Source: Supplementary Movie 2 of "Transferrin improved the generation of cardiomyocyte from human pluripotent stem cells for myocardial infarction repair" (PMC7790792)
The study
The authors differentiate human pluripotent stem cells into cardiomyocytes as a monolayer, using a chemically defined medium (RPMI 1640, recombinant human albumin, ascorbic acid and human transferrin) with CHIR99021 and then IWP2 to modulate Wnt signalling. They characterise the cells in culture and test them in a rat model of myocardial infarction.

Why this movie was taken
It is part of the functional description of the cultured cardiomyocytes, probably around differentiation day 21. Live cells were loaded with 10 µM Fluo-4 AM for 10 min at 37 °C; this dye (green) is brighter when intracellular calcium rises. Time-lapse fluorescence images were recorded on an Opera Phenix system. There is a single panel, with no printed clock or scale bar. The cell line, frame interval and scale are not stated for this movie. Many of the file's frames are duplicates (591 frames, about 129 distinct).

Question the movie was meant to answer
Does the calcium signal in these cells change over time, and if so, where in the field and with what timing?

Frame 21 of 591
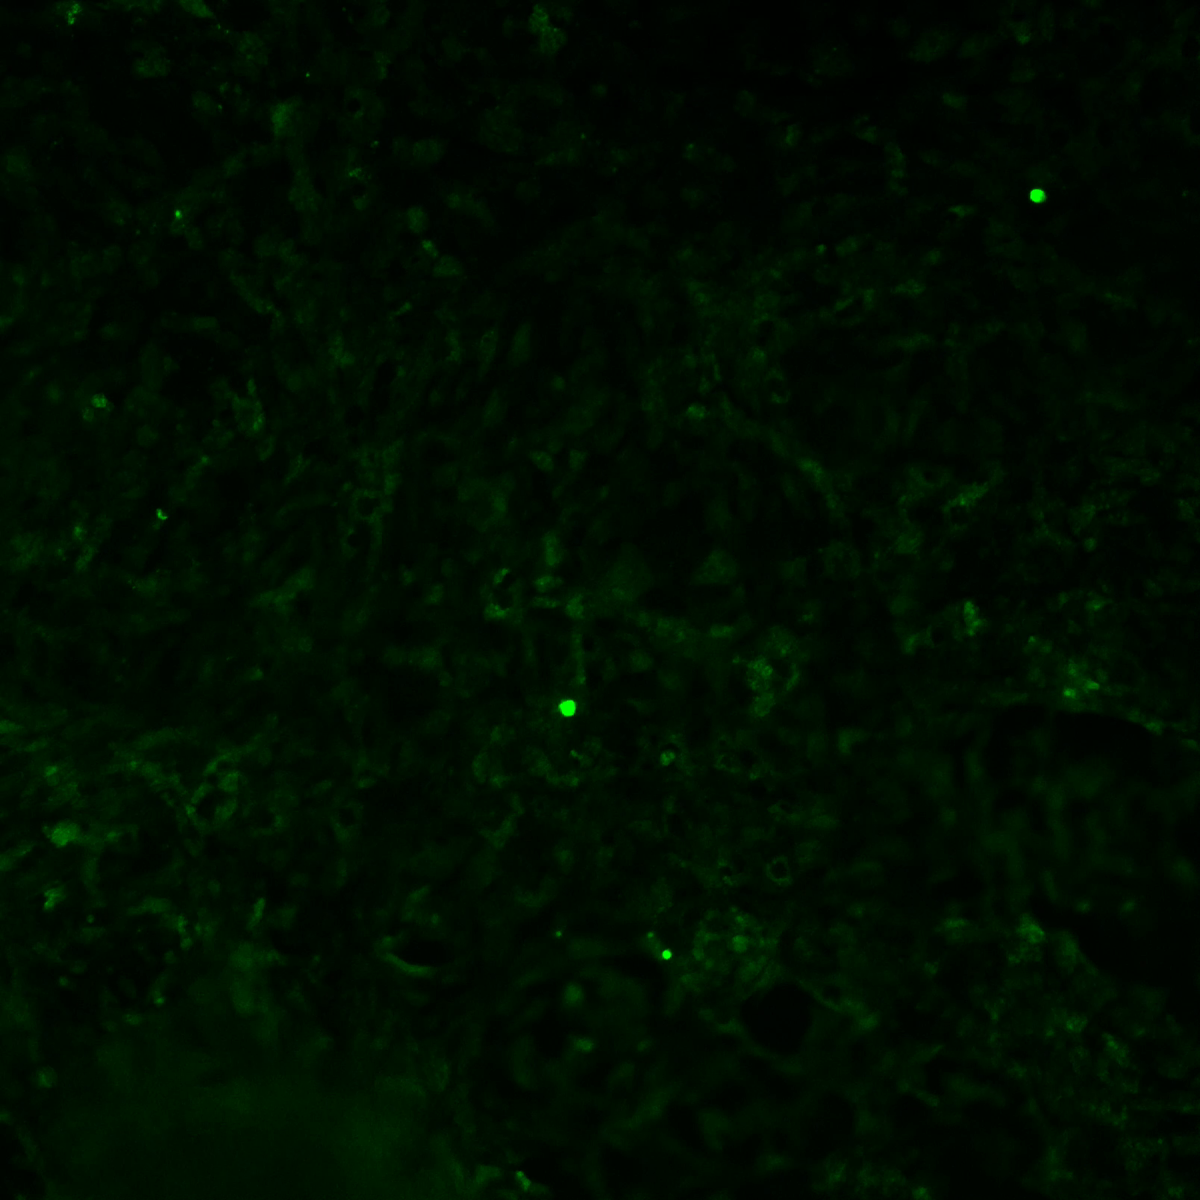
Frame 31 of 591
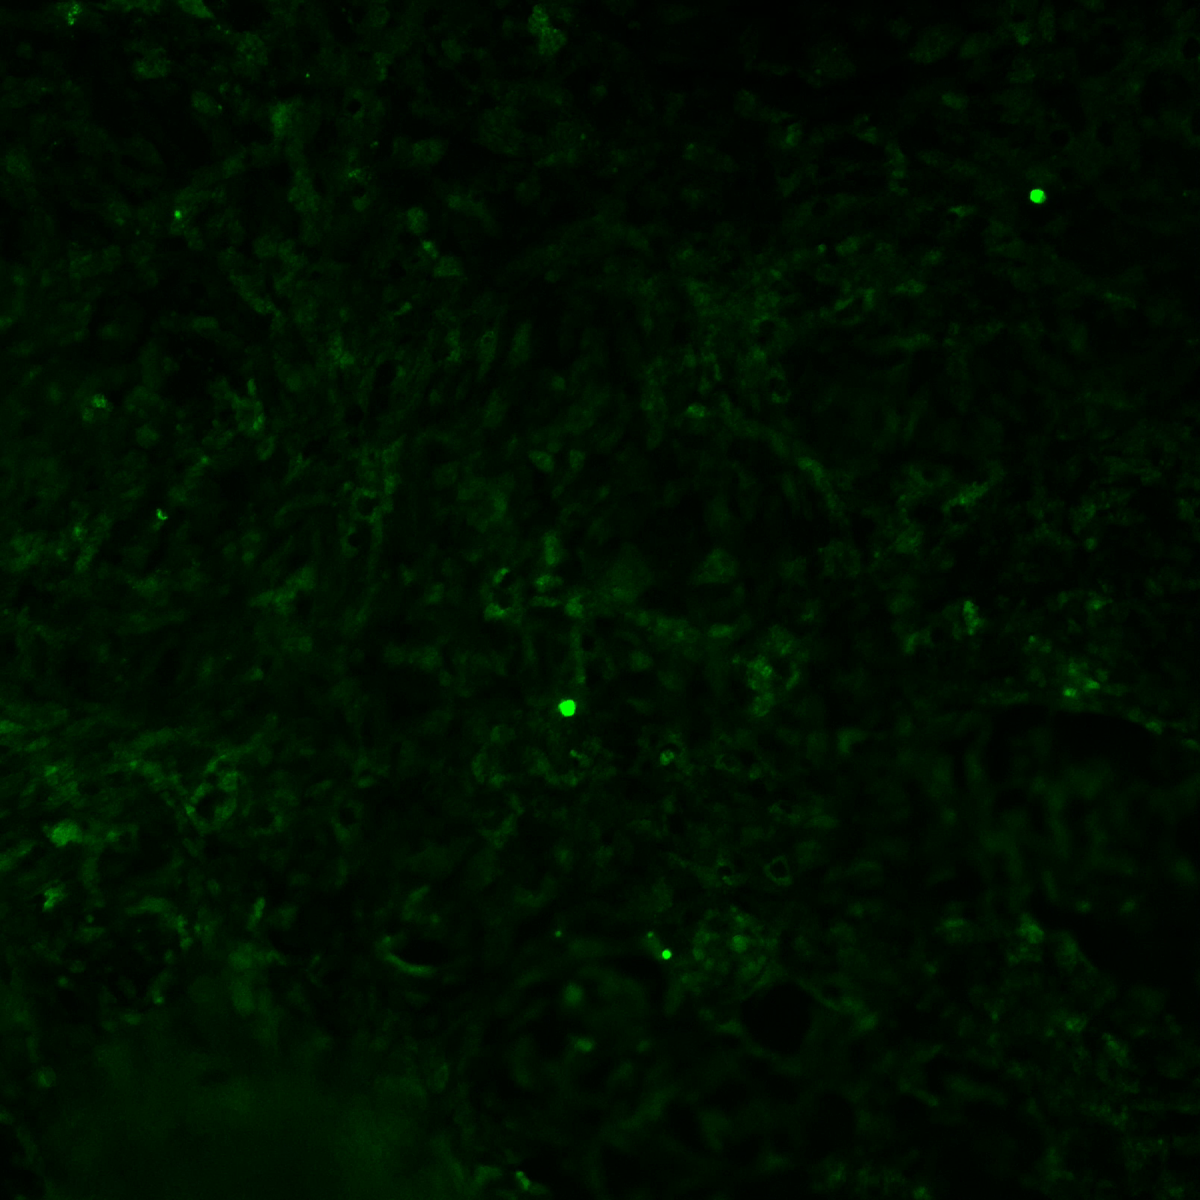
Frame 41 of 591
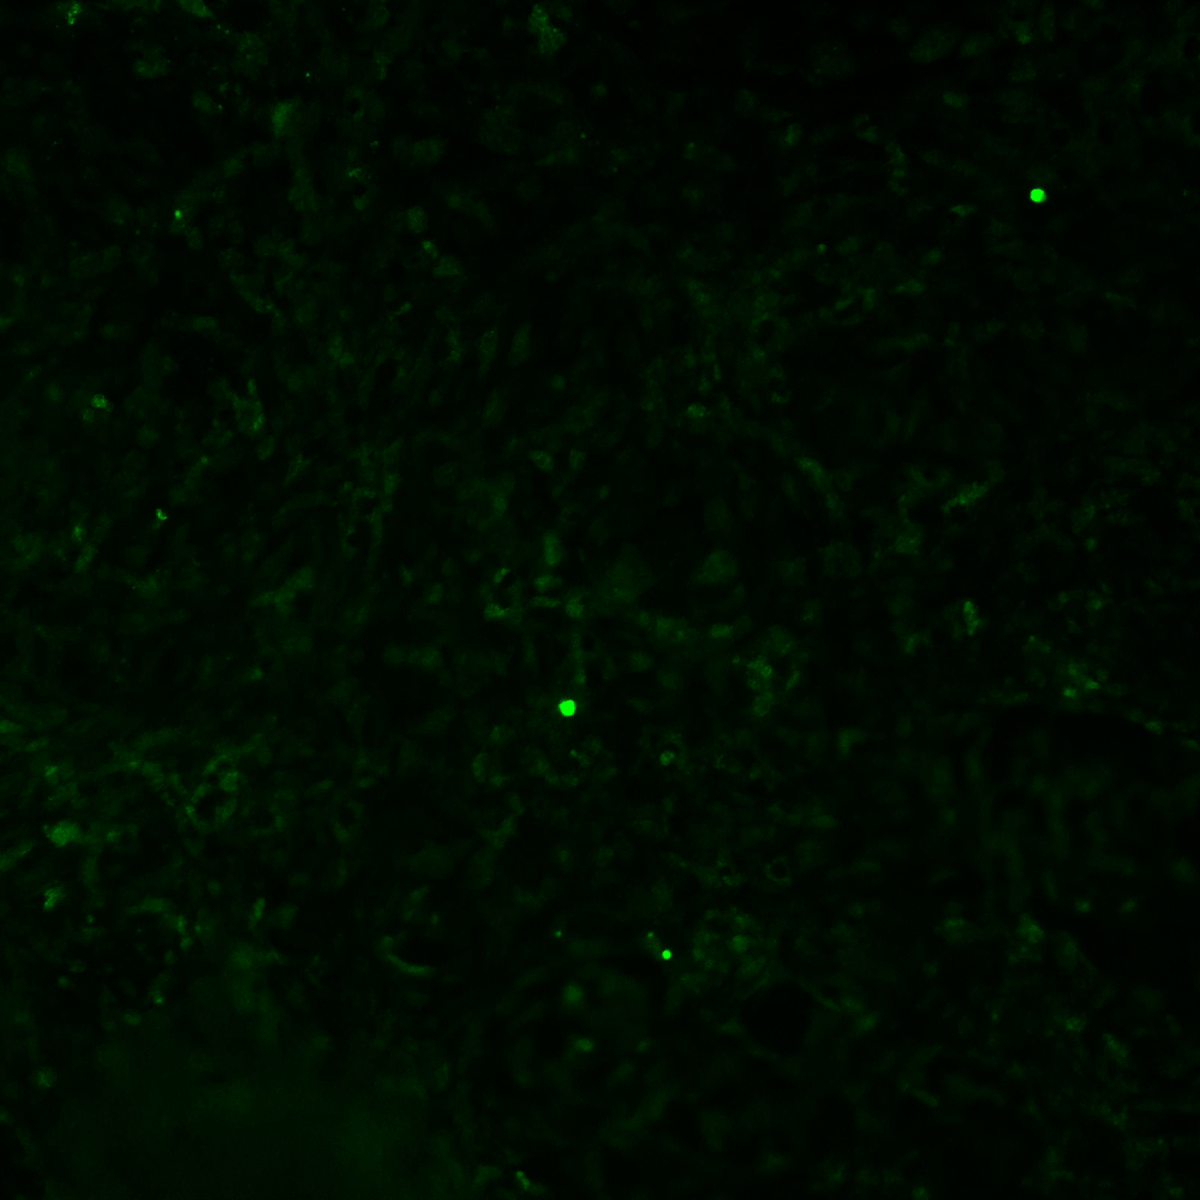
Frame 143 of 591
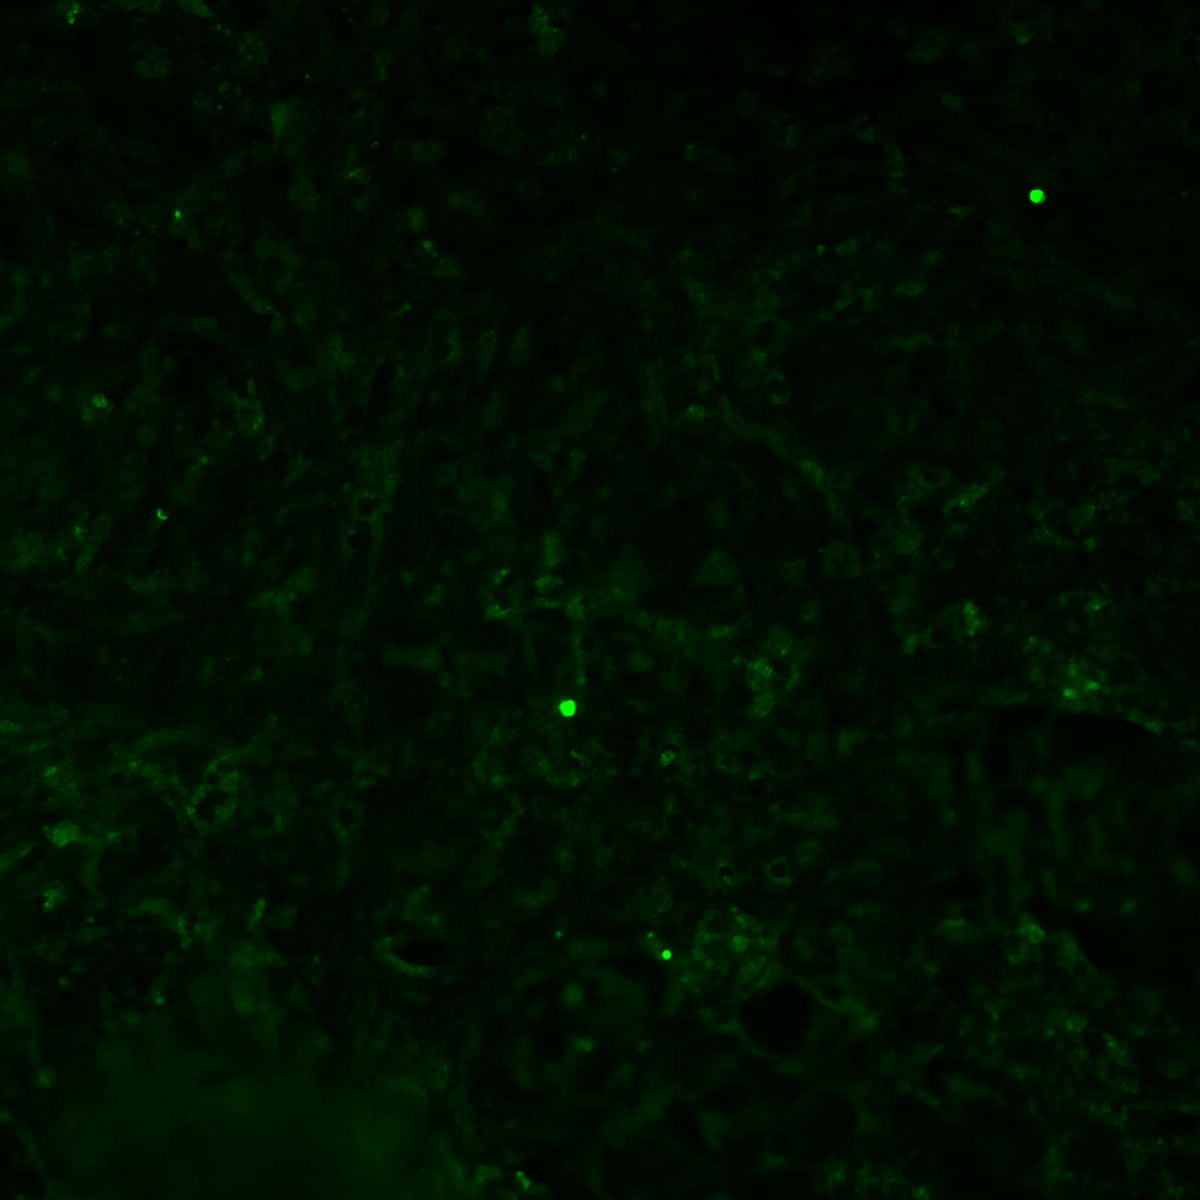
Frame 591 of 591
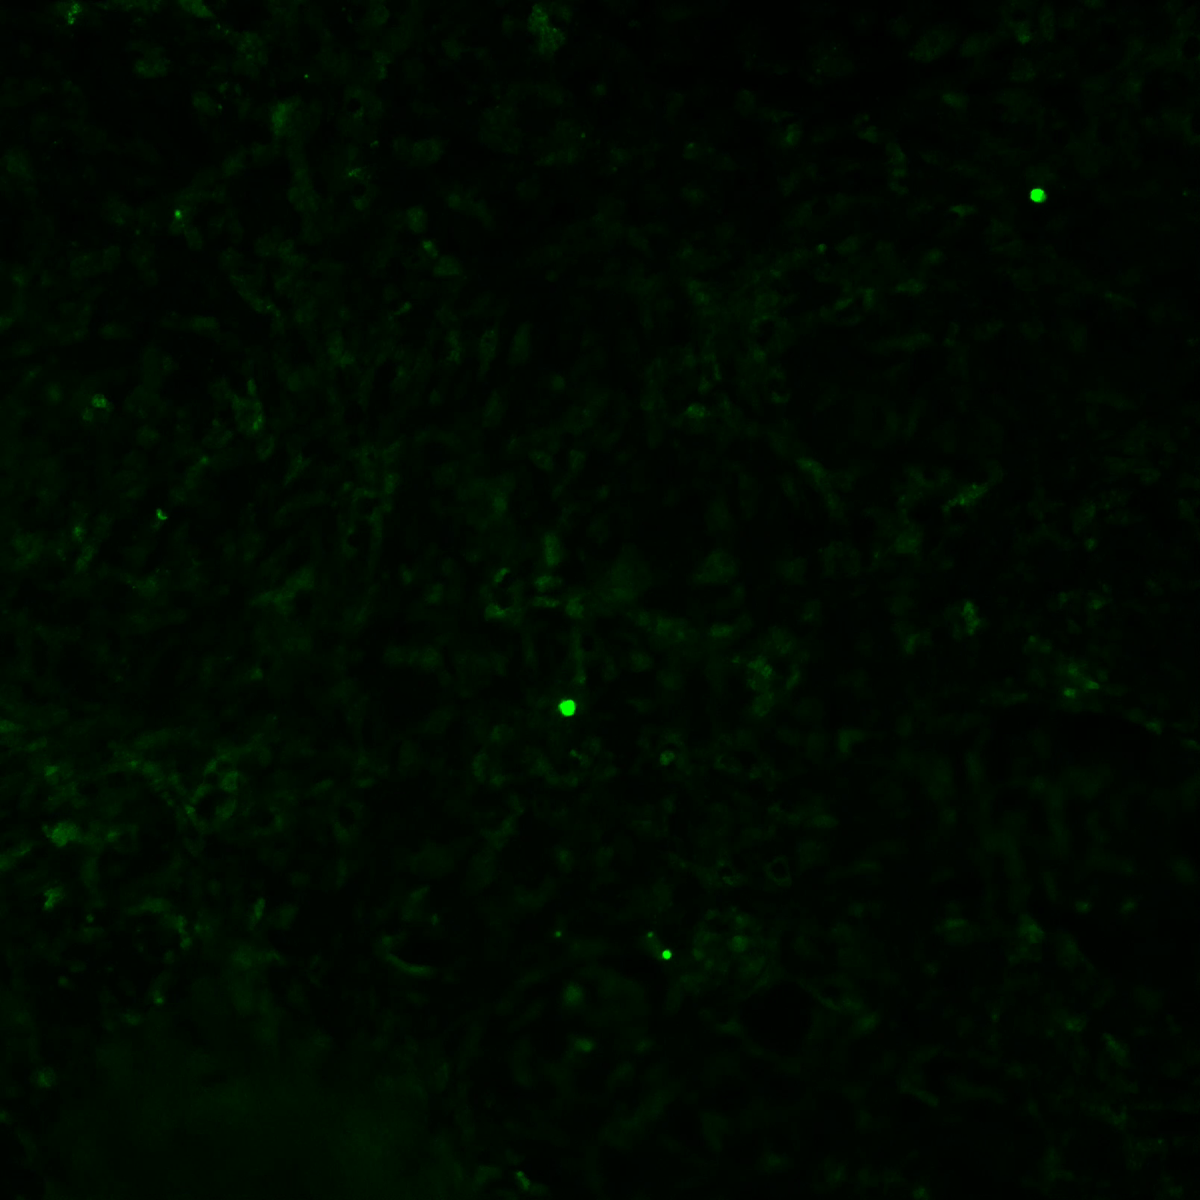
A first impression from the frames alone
Cells beside the gaps lead the calcium cycle early and late in the recording. Seen: at frame 21 the gap-side cells have brightened while the upper right has not. At frame 31 the upper right catches up as the gap side holds or fades. At frame 135 the gap side is almost black, and by frame 143 it is bright again. At frame 591 it has cleared furthest. Known: cells at a free edge have fewer coupled neighbours drawing off current, so weakly automatic cells can reach threshold there more easily. Inference: the gaps may favour the pacemaker site rather than merely lie near it. A source just outside the field, or a regional difference in calcium kinetics, would look similar.

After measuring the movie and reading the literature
Lower-right cells beat first; gaps not shown responsible
In one sheet of beating human heart cells, the calcium rise was further along in the lower right of the view than in the top right on all 15 beats that could be scored, but cells beside the empty gaps were no earlier than their position in the sheet predicts, and the starting point may lie outside the picture.

This Fluo-4 movie is one field of one culture, and nothing in it can test cause: there is no voltage signal, second calcium movie or newly made gap, and only about four images per beat. The file holds 60 real images, each repeated ten times, about 0.33 s apart if matched to the authors' trace (inferred).

The cells beat together, but not in exact unison. The gap rim is further along its rise than the upper right in 15 of 15 scored beats, and than the upper left in 15 of 15, by two measures. Lag maps from three thirds of the recording are nearly identical (0.96-0.99). The first reader therefore saw something real at frames 21 and 143, although the order is present throughout, not just early and late. At frame 135 the whole field is near its trough, and at frame 591 the bottom edge has cleared further than the gap rim.

Whether this is a travelling front is inferred. A direct onset difference, lower right rising while upper right still falls, was caught in only 2 of 15 beats. A transient fit could not separate delay from slower rise, and a no-lag fit was only slightly worse. The apparent speed, about 0.7 cm/s, is low. I give a front from at or below the lower edge about 70%, and regional kinetics alone about 18%. Camera row timing is unlikely, although most lag variance does run along rows.

The gap idea is not supported. Lag rises with distance from the gaps (0.80), but they lie at the early end of a field-wide gradient. When the same gap pattern is moved elsewhere and the gradient removed, 31%, 52% and 63% of placements look as early as the real one. The earliest point is on the bottom border in 12 of 12 overlapping windows, though smoothing may favour borders. Evidence the other way: the rim leads tissue 100-180 px away in 14 of 15 beats by a tiny margin, a partial correlation of 0.28-0.29 remains after detrending, and rim versus bottom edge is unresolved (11 of 15 by level, 7 of 15 by ratio).

The paper uses the movie for rhythm alone. One-sided spontaneous spread is already known in hiPSC sheets (PMC7511828) and border-favoured foci with the same load argument are known in models (PMC5877903). What remains is one more example of an ordinary regional order; faster, wider imaging and newly cut holes would be needed to revive the gap hypothesis.

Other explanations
1. Gaps host or favour the pacemaker: about 6%. For: the gaps lie in the leading region; raw lag-distance correlation 0.80 early and 0.79 late, 0.28-0.29 after a quadratic trend; rim ahead of ring in 14 of 15 beats by a very small margin. Against: pattern-shift null 31%, 52%, 63%; single-site null 0.11-0.68; earliest point on the frame border. Only one field and two or three gap sites.
2. Regional calcium kinetics without propagation as the whole cause: about 18%. For: regionally different rise and decay, small gain from adding a lag, direct onset difference in only 2 of 15 beats. Against: those 2 beats, with changes of +0.51/-0.12 and +0.44/-0.08.
3. Row-by-row camera readout: under 3%. For: row position alone explains 75-81% of lag variance. Against: about 0.5 sample, or 170 ms (inferred), exceeds sCMOS readout (established knowledge; this instrument's mode was not stated), and left/right points on the same rows differ by 0.13-0.19 sample.
4. Bleaching or display scaling: under 3%; neither gives a beat-locked spatial order.

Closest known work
Nearest: PMC7511828 (opened, passages read): in hiPSC-CM sheets a spontaneous excitation from one region propagates unidirectionally. Same: one-sided spread over about 1 mm. Different: electrodes, 44-66-day cells, 0.19-0.23 m/s paced, no gaps.
PMC5877903 (opened, passages read): in simulated monolayers foci were usually at no-flux borders because border clusters have fewer cells to depolarise. Same: the proposed edge mechanism. Different: outer border of a model, not holes in a culture.
PMC6130777 (opened, passages read): ectopic beats from high-curvature borders of depolarised regions in rat monolayers; not holes.
PMC4452796 (opened, passages read): one to several focal sites in rat monolayers; not gap-linked.
What is left as new: only that this particular day-21 sheet has a stable lower-right to upper-right order, which the source paper does not mention. The gap link would be new in a culture, but is not supported here.

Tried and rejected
Transient fit to split onset lag from rise time: first attempt returned nothing, second ran off in rise time. Raw lag-distance correlation (0.80) rejected as evidence because the gaps sit at the early end of a field-wide gradient. Late dark patches at the top of the field were dropped as a control: enlarged, they are dim cell-covered areas rather than clear holes. Motion timing in the brightfield movie was patchy. Searches for edge or hole pacemakers in hiPSC sheets found no direct test of internal gaps.

